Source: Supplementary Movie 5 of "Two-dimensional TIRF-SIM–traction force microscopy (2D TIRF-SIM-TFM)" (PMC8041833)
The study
The authors combine traction force microscopy, which calculates cell forces from the shifts of fluorescent beads on an elastic gel, with fast super-resolution TIRF-SIM imaging, and test it on several cell types alongside widefield (WF) imaging.

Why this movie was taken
It is the test on immune cell activation. A living rat basophilic leukaemia (RBL) cell expressing Lifeact-citrine (F-actin, shown in grey-white) sits on a 10 kPa silicone gel coated with IgE, which engages its Fcε receptors, and with 40 nm red beads (not shown here). Left: TIRF-SIM; right: WF, made by averaging the same raw frames. The colour map is calculated lateral stress, 0 (dark purple) to 40 Pa (yellow); black arrows are the vector field. Stress comes from bead displacement between every other bead image, analysed in 20-pixel (600 nm) windows. Frames are 8 s apart (0.125 fps); the printed clock runs from 0 to 192 s. Scale bar 10 µm.

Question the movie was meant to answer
What lateral stresses are measured at the gel surface during RBL cell activation, where and when, and how do the TIRF-SIM and WF maps compare?

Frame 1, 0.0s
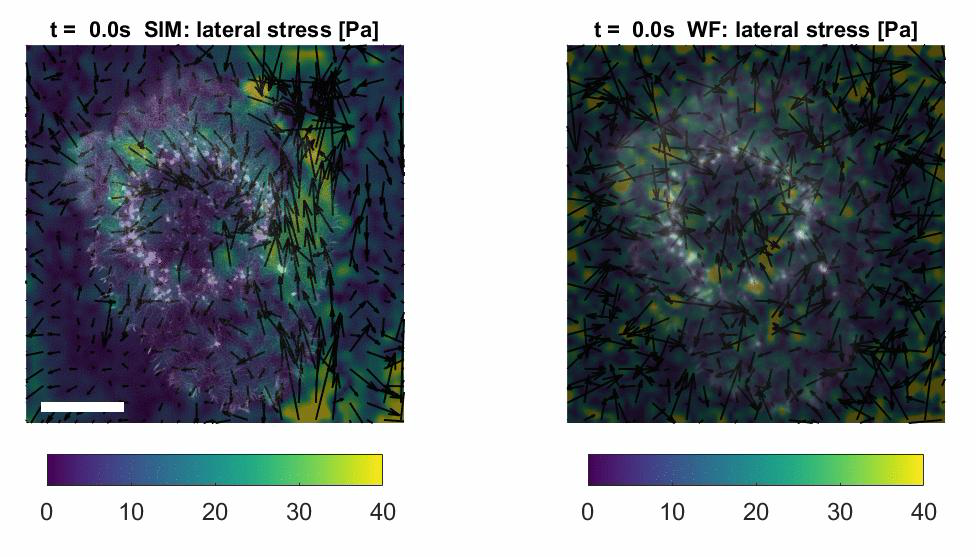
This RBL cell, a mast-cell-like line, is already spread on the IgE-coated gel, so activation is under way rather than about to begin. In mast cells generally, clustered Fcε receptors signal through Lyn and Syk to raise calcium and drive Rac-dependent actin assembly. In RBL cells on IgE-coated glass, the contact centre begins to lose F-actin about 200 s after landing, and bright actin vortices and asters rich in Arp2/3 gather at the front of the remaining actin (PMC6405992). This cell has therefore probably been attached for minutes.

Here Lifeact marks a ring of dense F-actin puncta, roughly 15-18 µm across, around an actin-poorer centre. The lamella beyond is dense in F-actin on its upper-left side, but thin with a short-spiked edge on the side below, where it extends furthest. The puncta are probably such vortices and asters; Lifeact alone cannot exclude podosome-like or endocytic actin.

The experiment asks whether this cortex shears the gel. The bead positions fit shifts measured against the last image of the series, so the map probably reports load relative to that state, not absolute tension. In TIRF-SIM, stress is low beneath much of the cell, with patches of about 20-35 Pa near the upper ring. The strongest band runs along the right flank and out past the cell to the field borders, so it is probably not all cell-generated. WF scatters hotspots and disordered arrows equally on and off the cell, suggesting tracking noise that obscures weak forces.

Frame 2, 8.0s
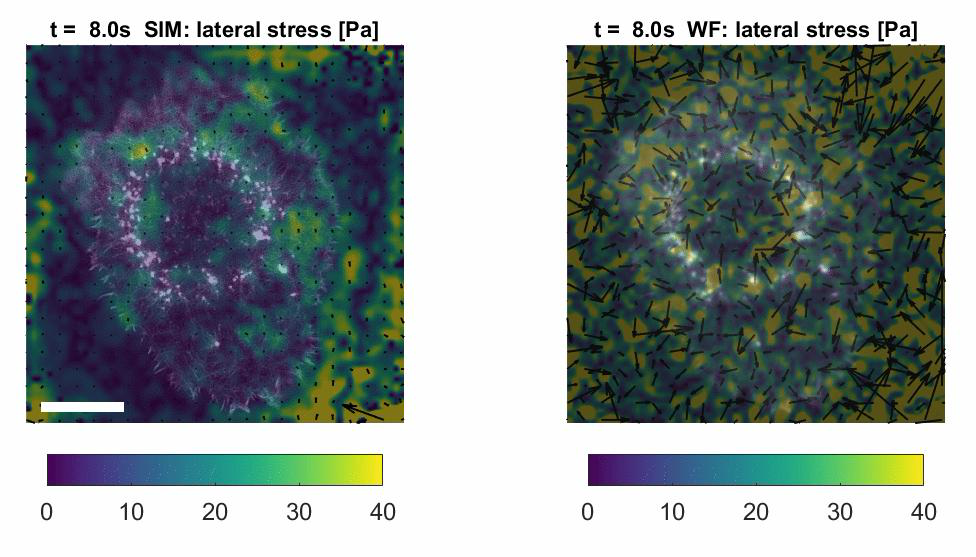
The RBL cell holds its actin architecture over these 8 s: the ring of puncta and its actin-poor centre stay in place, and the fringed lamella edge neither clearly advances nor retracts. Yet the strong stress band along the right flank has largely collapsed, leaving a weaker patch of roughly 25-30 Pa beside the ring, while the highest values now sit off the cell near the field borders. Losing that much load without visible actin remodelling supports the view that much of the band came from gel or stage drift or tracking error. The patch at the upper-left ring persists near 35 Pa, so it is a better candidate for cell-generated shear, perhaps actomyosin pulling through local adhesions, though myosin is not labelled.

The SIM arrows have probably shrunk through rescaling to one large corner vector, not because the cell relaxed. WF stress rises on and off the cell alike; two recurring hotspots near the lower ring lack clear SIM counterparts, so tracking error remains likely.

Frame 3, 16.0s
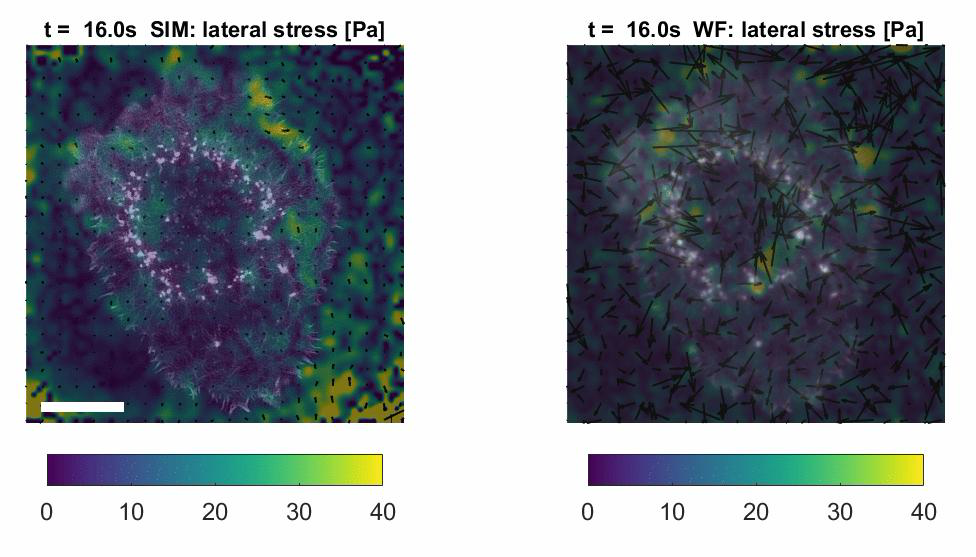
The RBL cell's strongest measured load beneath it has shifted from the upper-left ring to the upper-right lamella margin, while its actin ring holds. In the TIRF-SIM map, two small patches already present at that margin have grown to about 35-40 Pa. Their recurrence along the cell edge makes local shear plausible, perhaps from lamellar retrograde flow or actomyosin pulling on peripheral adhesions. The patch on the right flank also persists, near 30 Pa. Equally high values off the cell at the lower corners keep both readings tentative.

The upper-left patch, which I had favoured as cell-generated shear, eases to about 25 Pa without disappearing, so it may be a fading pull or noise. The puncta beside it show no obvious loss.

WF stress falls across the cell and bare gel together, too uniformly for a cell relaxing. One lower-ring hotspot recurs, but the upper-right SIM patches have no clear WF match.

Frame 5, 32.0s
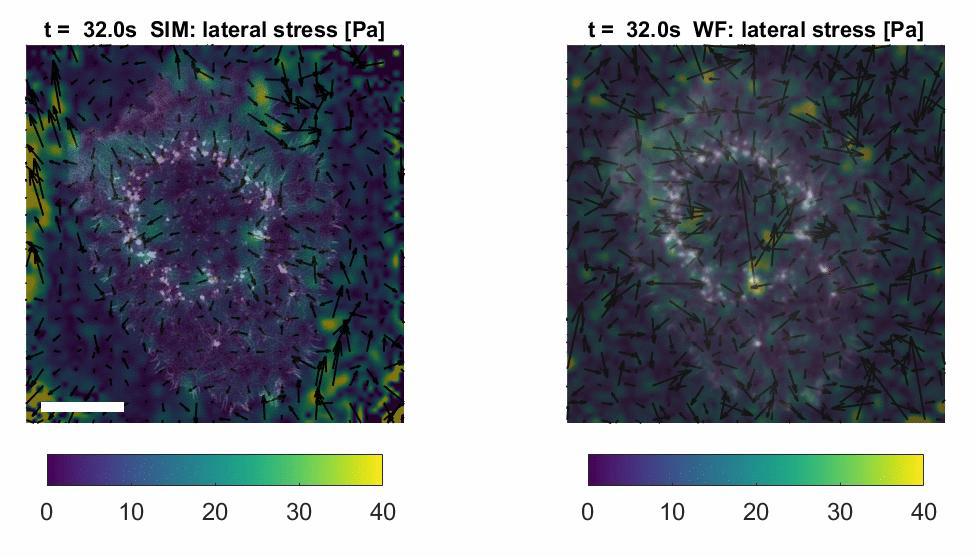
The RBL cell's peripheral load subsides while its upper-left lamella thins. Lifeact there drops by roughly an eighth between 16 and 32 s, while the lower lamella brightens by about a fifth and its marginal spikes sharpen. That contrast rules out simple bleaching, leaving local actin loss or an uneven change in focus. Fine actin features in the upper lamella move inward at roughly 20-35 nm/s, which is retrograde flow; those on the right flank barely move. The puncta ring keeps its layout.

In TIRF-SIM, the upper-right margin stays near 35-40 Pa at 24 s, with one patch stretching along the edge. By 32 s only small spots remain there and the right-flank patch has gone, leaving about 25 Pa beside puncta on the ring's right side.

With the large corner vector gone, the SIM arrows are readable. Above the ring they point down, in the direction of the actin flow, so flow dragging on adhesions could contribute. On the right flank they point leftward although actin flow there is near zero, so flow does not explain them. Arrows inside the left ring do not point inward, and large vectors on bare gel show residual drift or error.

WF arrows stay disordered. Its recurring lower-ring hotspot reaches about 40 Pa, against roughly 20 Pa nearby in SIM, so it remains doubtful.

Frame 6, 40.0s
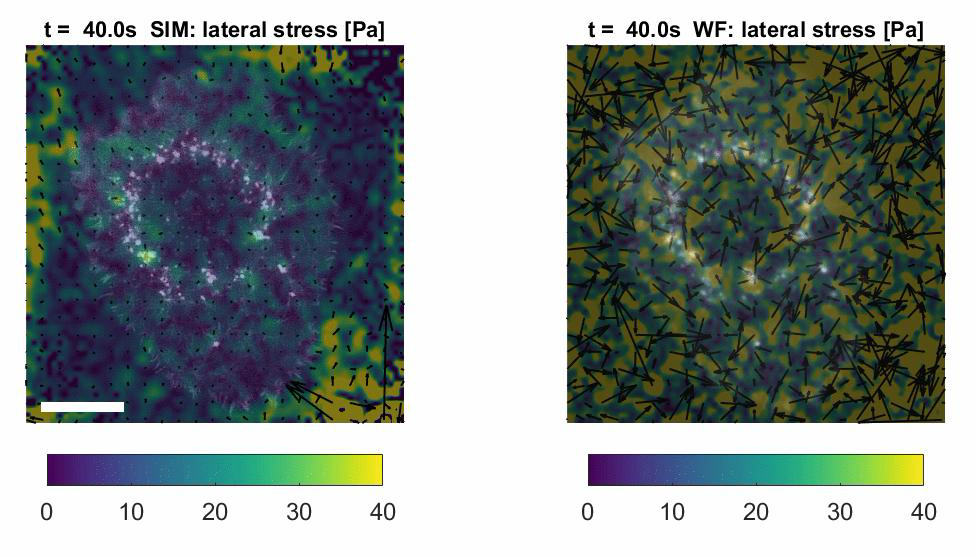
The RBL cell's strongest measured load under its body moves to the left side of the actin ring. In TIRF-SIM, a compact patch of about 40 Pa coincides with a bright actin cluster at the lower left, where stress was roughly 20-25 Pa at 32 s, and a smaller patch of about 35 Pa appears just outside the left ring. The cluster was already there, so any new pull probably came from existing actin engaging or tensioning an adhesion rather than from new assembly. Podosome-like structures can load a substrate this locally, but one interval cannot separate that from tracking error. The patch beside the right-hand puncta persists near 25 Pa, while the upper-right margin spot has faded.

The inward pattern cannot be tested now, because huge vectors on bare gel at the lower right have again shrunk the other arrows.

WF stress saturates on and off the cell together, which no cell contraction would produce. Bead tracking probably failed, perhaps through a focus or image-quality change that SIM tolerated better beneath the cell.

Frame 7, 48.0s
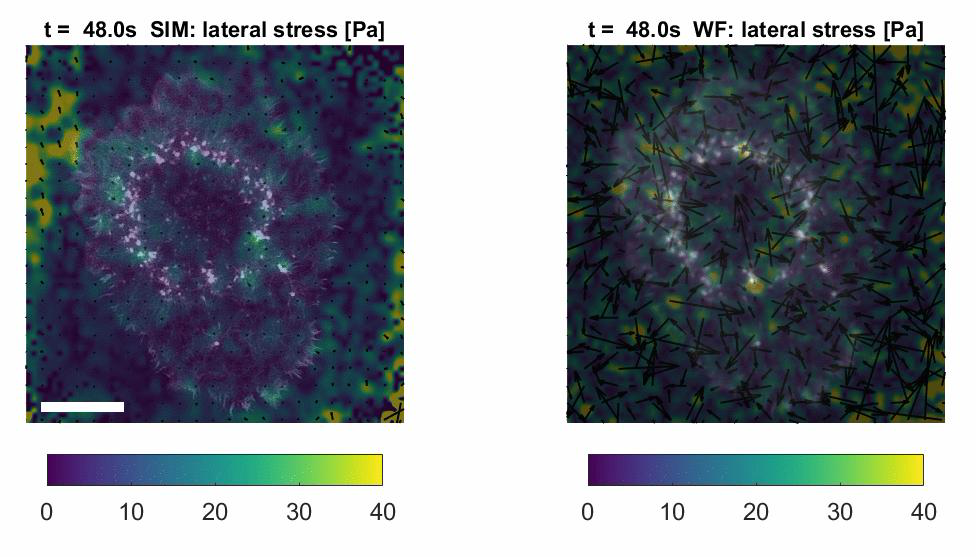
The RBL cell is no longer loading the gel so strongly at the lower left of its ring. The roughly 40 Pa TIRF-SIM patch there has faded to about 20-30 Pa within one interval, and the patch outside the left ring has dropped to about 20-25 Pa. Actin puncta still mark the lower-left site without an obviously bright cluster, so part of the brightness I described at 40 s was probably the stress overlay. A brief pull and release remains possible, but tracking error now looks at least as likely. The patch beside the right-hand puncta persists near 25-30 Pa, making it the steadiest candidate for actin-linked load.

WF stress falls on and off the cell together while the bead images begin to regain contrast. Both fit partial recovery from a focus or image-quality lapse at 40 s, not cell relaxation. WF's recurring hotspot beside the lower-ring actin remains near saturation without an equally strong SIM match, so it is still doubtful.

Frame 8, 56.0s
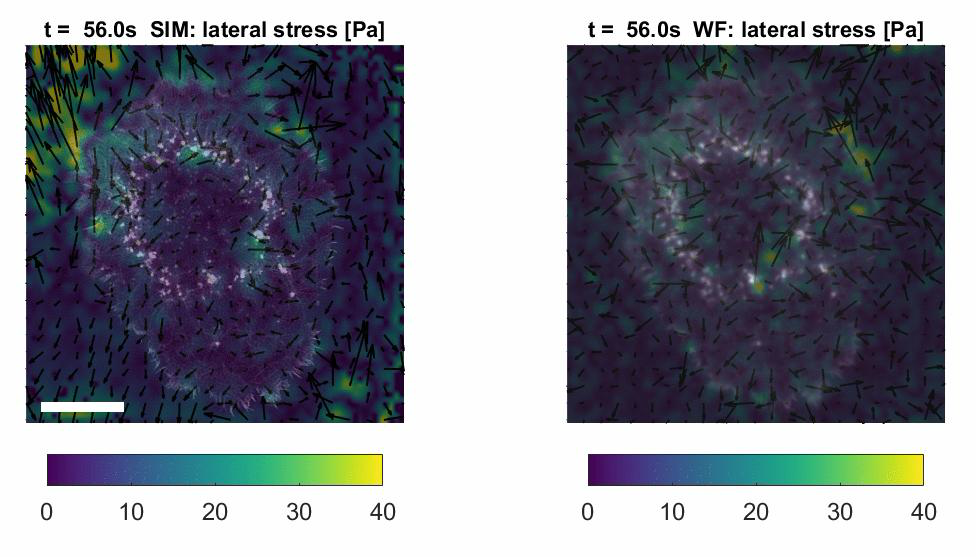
The RBL cell's measured shear now seems to be organised around its actin ring rather than pointing simply to its centre. With the TIRF-SIM arrows readable again, vectors in the upper and upper-left lamella point inward, while many just inside the left ring point outward, toward the puncta. The steady 20-25 Pa patch beside the right-hand puncta also carries an outward arrow, so I would no longer treat uniform inward pulling as the likely pattern. Lamellar retrograde flow meeting adhesive, contractile actin at the ring could produce this, but coherent down-left vectors on bare gel suggest that drift contributes.

Stress rises to about 25 Pa at the upper ring and 35 Pa in the left lamella, without obvious actin rebuilding at either site. WF stress drops over cell and gel alike, meaning cleaner tracking rather than relaxation, and WF now shares SIM's modest upper-left lamellar load, making that signal more credible. WF's lower-ring hotspot remains unmatched.

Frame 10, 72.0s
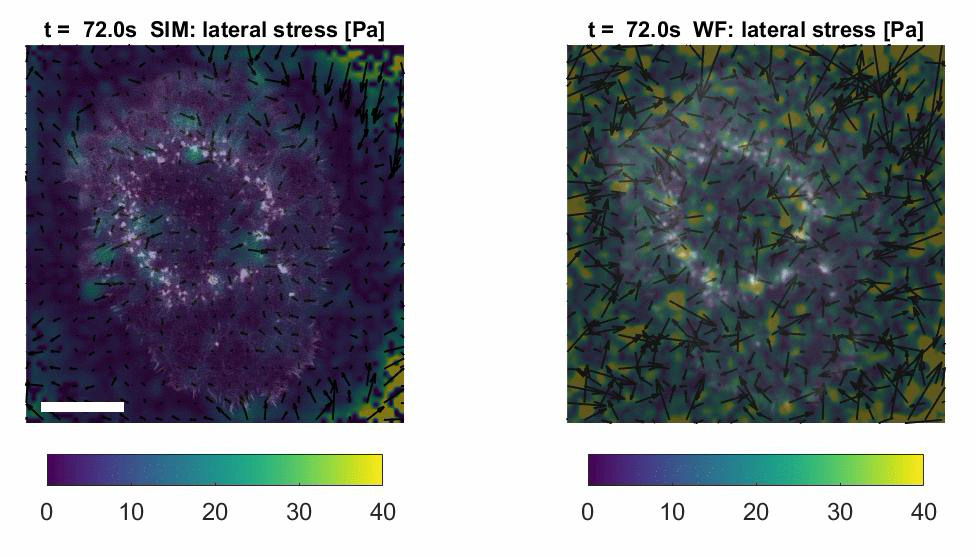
The RBL cell pushes a small lamellar lobe about 1 µm outward on its left flank, and two of its new load patches sit on that lobe. The lobe swells from about 56 s and is clear by 72 s, as local actin-driven protrusion would produce. In TIRF-SIM, load under the cell is mostly low at 64 s. By 72 s, patches of about 15-25 Pa mark the upper ring, both inner flanks of the ring and two spots in the left lamella, over the lobe. New membrane contact or flow dragging on fresh adhesions could shear the gel there, though coincidence is possible. The bare gel beside the lobe is quiet, which helps these patches stand out as cell-generated. The ring keeps its layout, so load at its puncta probably comes from tensioning existing actin or adhesions.

The upper-left lamellar signal I called more credible at 56 s faded along with the strong stress on the adjoining gel, so it was probably largely drift.

WF saturates again across cell and gel as both its actin and its beads blur, favouring another focus lapse over contraction. Its lower-ring hotspot, absent at 64 s, returns with that noise.

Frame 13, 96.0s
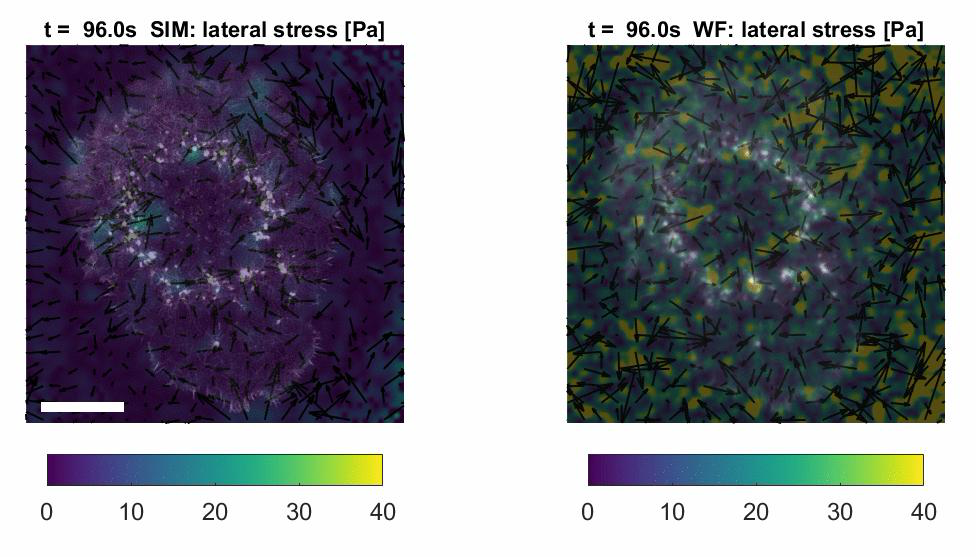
The RBL cell keeps its load at two places on its actin ring while the left-flank lobe starts to draw back. In TIRF-SIM, patches at the upper ring and inside the left ring hold position for 24 s, reaching about 25-30 Pa or more at 88 s and easing to roughly 20-25 Pa. The right-hand puncta site is less steady and drops to about 10 Pa by 96 s. The surviving pair outlasts strong border stress that rises at 88 s and is gone by 96 s, so drift alone is unlikely to make them. Because the beads appear to be compared with a common later image, persistence here means a held displacement rather than repeated fresh pulls. Tension on existing puncta or nearby adhesions would give it, although a fixed local tracking error remains possible.

The two left lamellar patches fade as the lobe under them retracts, which strengthens their link to that protrusion without proving it.

WF saturates through 88 s while its bead image reaches its lowest contrast and its actin also softens, so a focus lapse remains the better explanation. As WF partly clears at 96 s, hotspots near the upper and right-hand SIM sites lie amid many unmatched ones, so they add little.

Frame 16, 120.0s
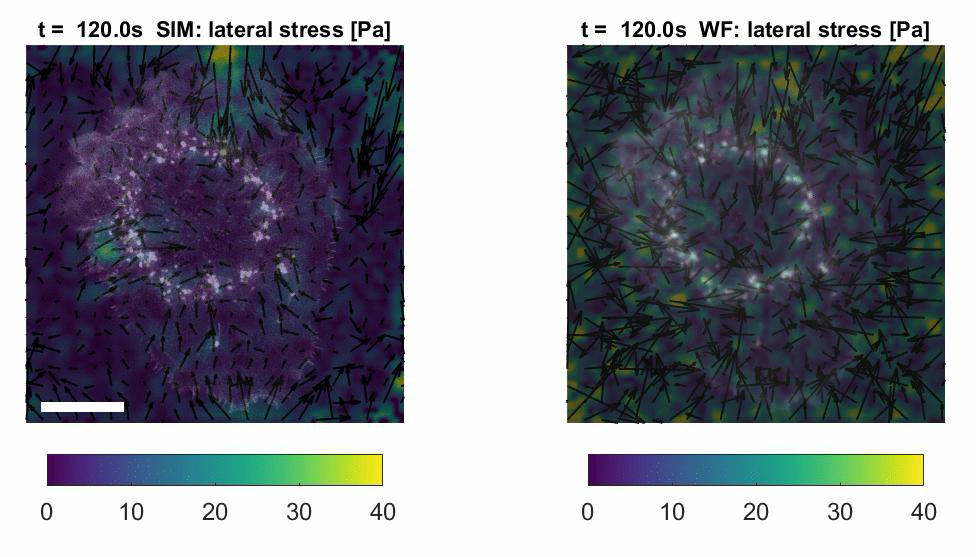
The RBL cell pushes its upper-left lamella outward while load eases at the ring sites I favoured at 96 s. A rounded lobe there brightens and advances by roughly half a micrometre over these 24 s, while actin features on the upper side keep moving inward. Edge advance with retrograde flow is what Arp2/3-driven lamellipodia do, and RBL cells on IgE-coated glass show continuous lamellipodial undulations (PMC6405992). The lower lamella shows no matching brightening, so this is local to the upper-left side; uneven focus may add to it.

In TIRF-SIM, stress at the upper ring, inner left ring and right-hand puncta sinks toward background, while a patch just outside the lower-left ring grows to about 25 Pa by 120 s. It lies near the base of the left-flank lobe, which has drawn back, so a pull during retraction is possible. The puncta ring itself persists.

Many SIM vectors above and below the cell now point inward, as contraction would produce, yet the largest, near 40 Pa, start at the upper field border, where edge error or drift is likelier.

WF calms at 104 s and loses its lower-ring hotspot, supporting tracking error there. Brief WF hotspots inside the left ring and then beside the right-hand puncta fall near SIM sites, but neither lasts.

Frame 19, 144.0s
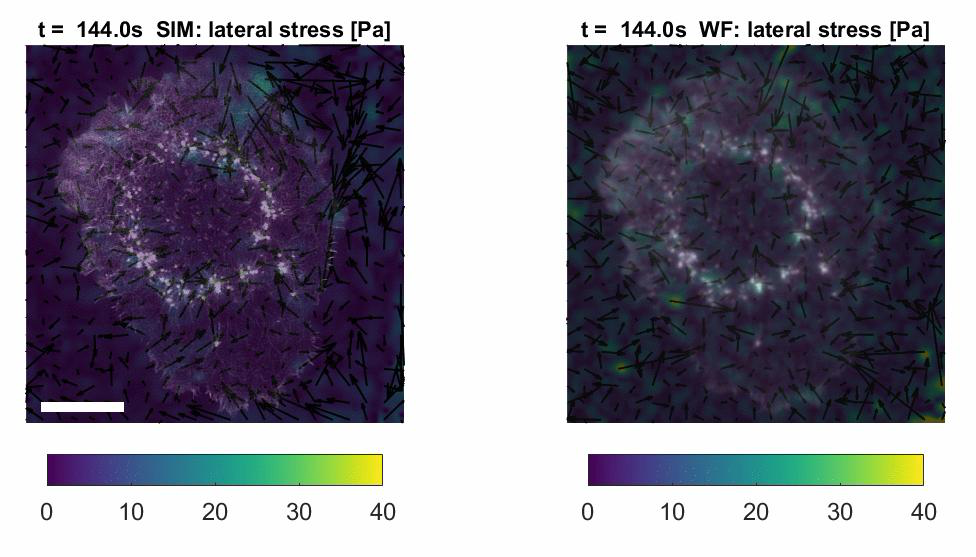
The RBL cell probably did not generate the large inward stress wave of this interval. In TIRF-SIM, stress spreads along the upper border and reaches saturation by 136 s, with weaker stress below; vectors point down above the cell and up below it, even on bare gel. It vanishes by 144 s while the actin ring persists. Bead and actin images both lose contrast at 136 s and regain it by 144 s, so a focus or bead-image distortion fits better than contraction, and the inward vectors I linked to contraction at 120 s are now weak evidence.

The lower-left load fades by 136 s. A patch of about 25 Pa on the bright upper-left lobe comes and goes within the wave, so it may be part of it. About 15-20 Pa remains inside the upper ring at 144 s, but several micrometres to the right of the earlier upper-ring site, so it does not show one persistent anchor. The long arrows at upper right probably reflect rescaling.

The upper-left lamella keeps brightening and holds an edge that has moved outward, now resolving into fine fibres. Its gain persists as focus comes and goes, which favours a real actin-rich protrusion. The lower fringe sharpens again, so its earlier fading was probably focus.

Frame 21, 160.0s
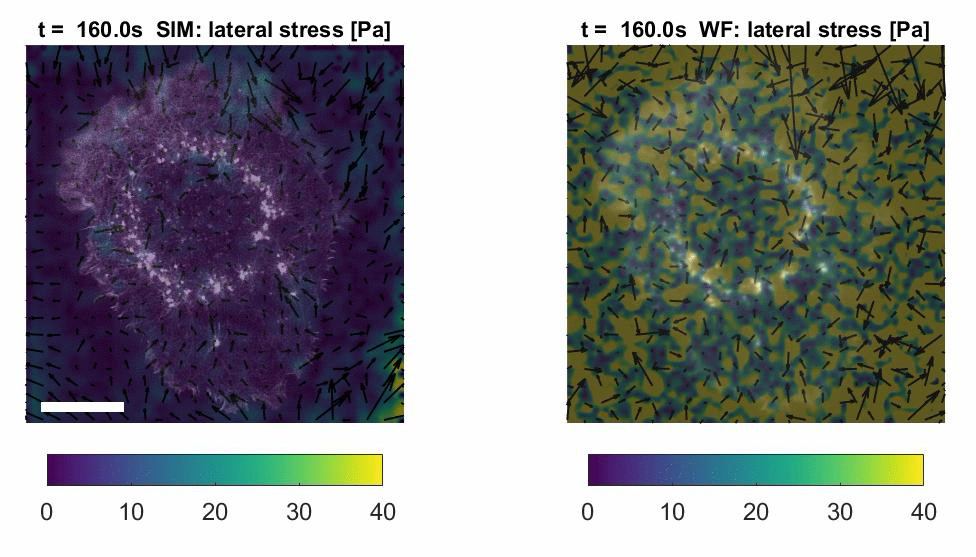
The RBL cell keeps its actin ring while its measured loading stays faint. At 152 s both maps are at their quietest in a while, leaving little more than a 10-15 Pa TIRF-SIM patch just inside the upper-right ring. That fits weak tension on existing puncta or nearby adhesions, with most of the cortex holding the gel close to its final position. Bead shifts beneath the cell are then mostly about a nanometre, rising to a few nanometres at 160 s, so small tracking errors matter.

By 160 s, weak SIM patches of about 10-15 Pa return in the left lamella and near the upper-right margin. They return with inward vectors on bare gel and a saturated lower-right corner, so fresh contraction is unproven. WF now fails across the whole field, although its bead image has not blurred as it did in earlier lapses; a cell would not do this to bare gel, so the cause is probably technical but not simply focus.

The upper-left lamella stays bright through both states, strengthening the case for lasting actin-rich protrusion or ruffling. A second, small lobe now pushes out on the right flank, where the edge had been almost still.

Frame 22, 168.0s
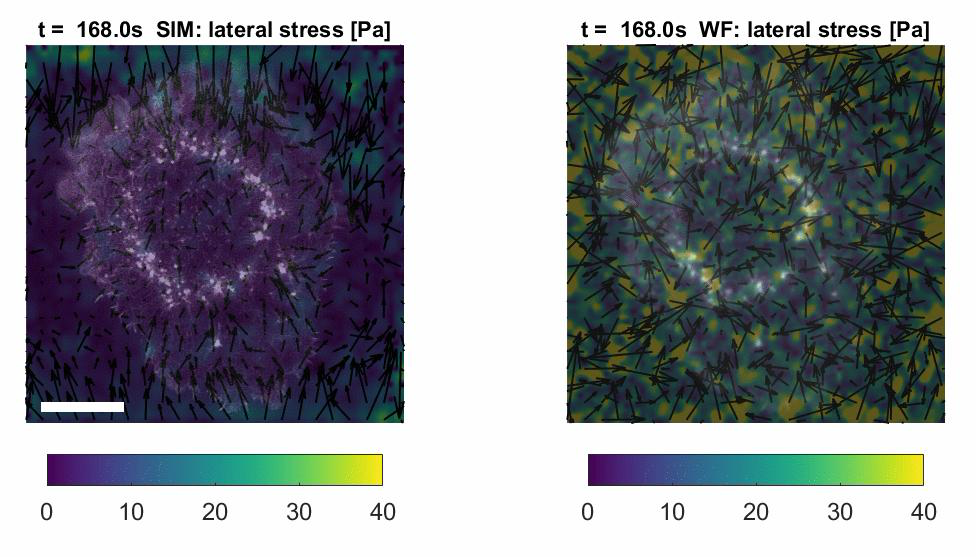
The RBL cell shows no sign of a new contraction: its actin ring keeps its layout, and the faint TIRF-SIM patches of 160 s sink to about 10 Pa or less in the left lamella and inside the upper ring. Such short-lived load could be a brief adhesion pull, but their arrival and loss within two intervals fits small tracking errors as well.

Vectors converge on the cell from above and below, which looks contractile. Yet stress is highest, about 20-25 Pa, along the upper border and right-hand gel, and falls toward the cell. A cell pulling through adhesions should do the opposite, so focus or bead-image distortion remains likelier. Arrows look longer probably because the saturated lower-right corner has gone.

WF partly recovers on and off the cell together. Its hotspots beside the right-hand and lower-left puncta lack SIM counterparts, so they do not establish pulling there.

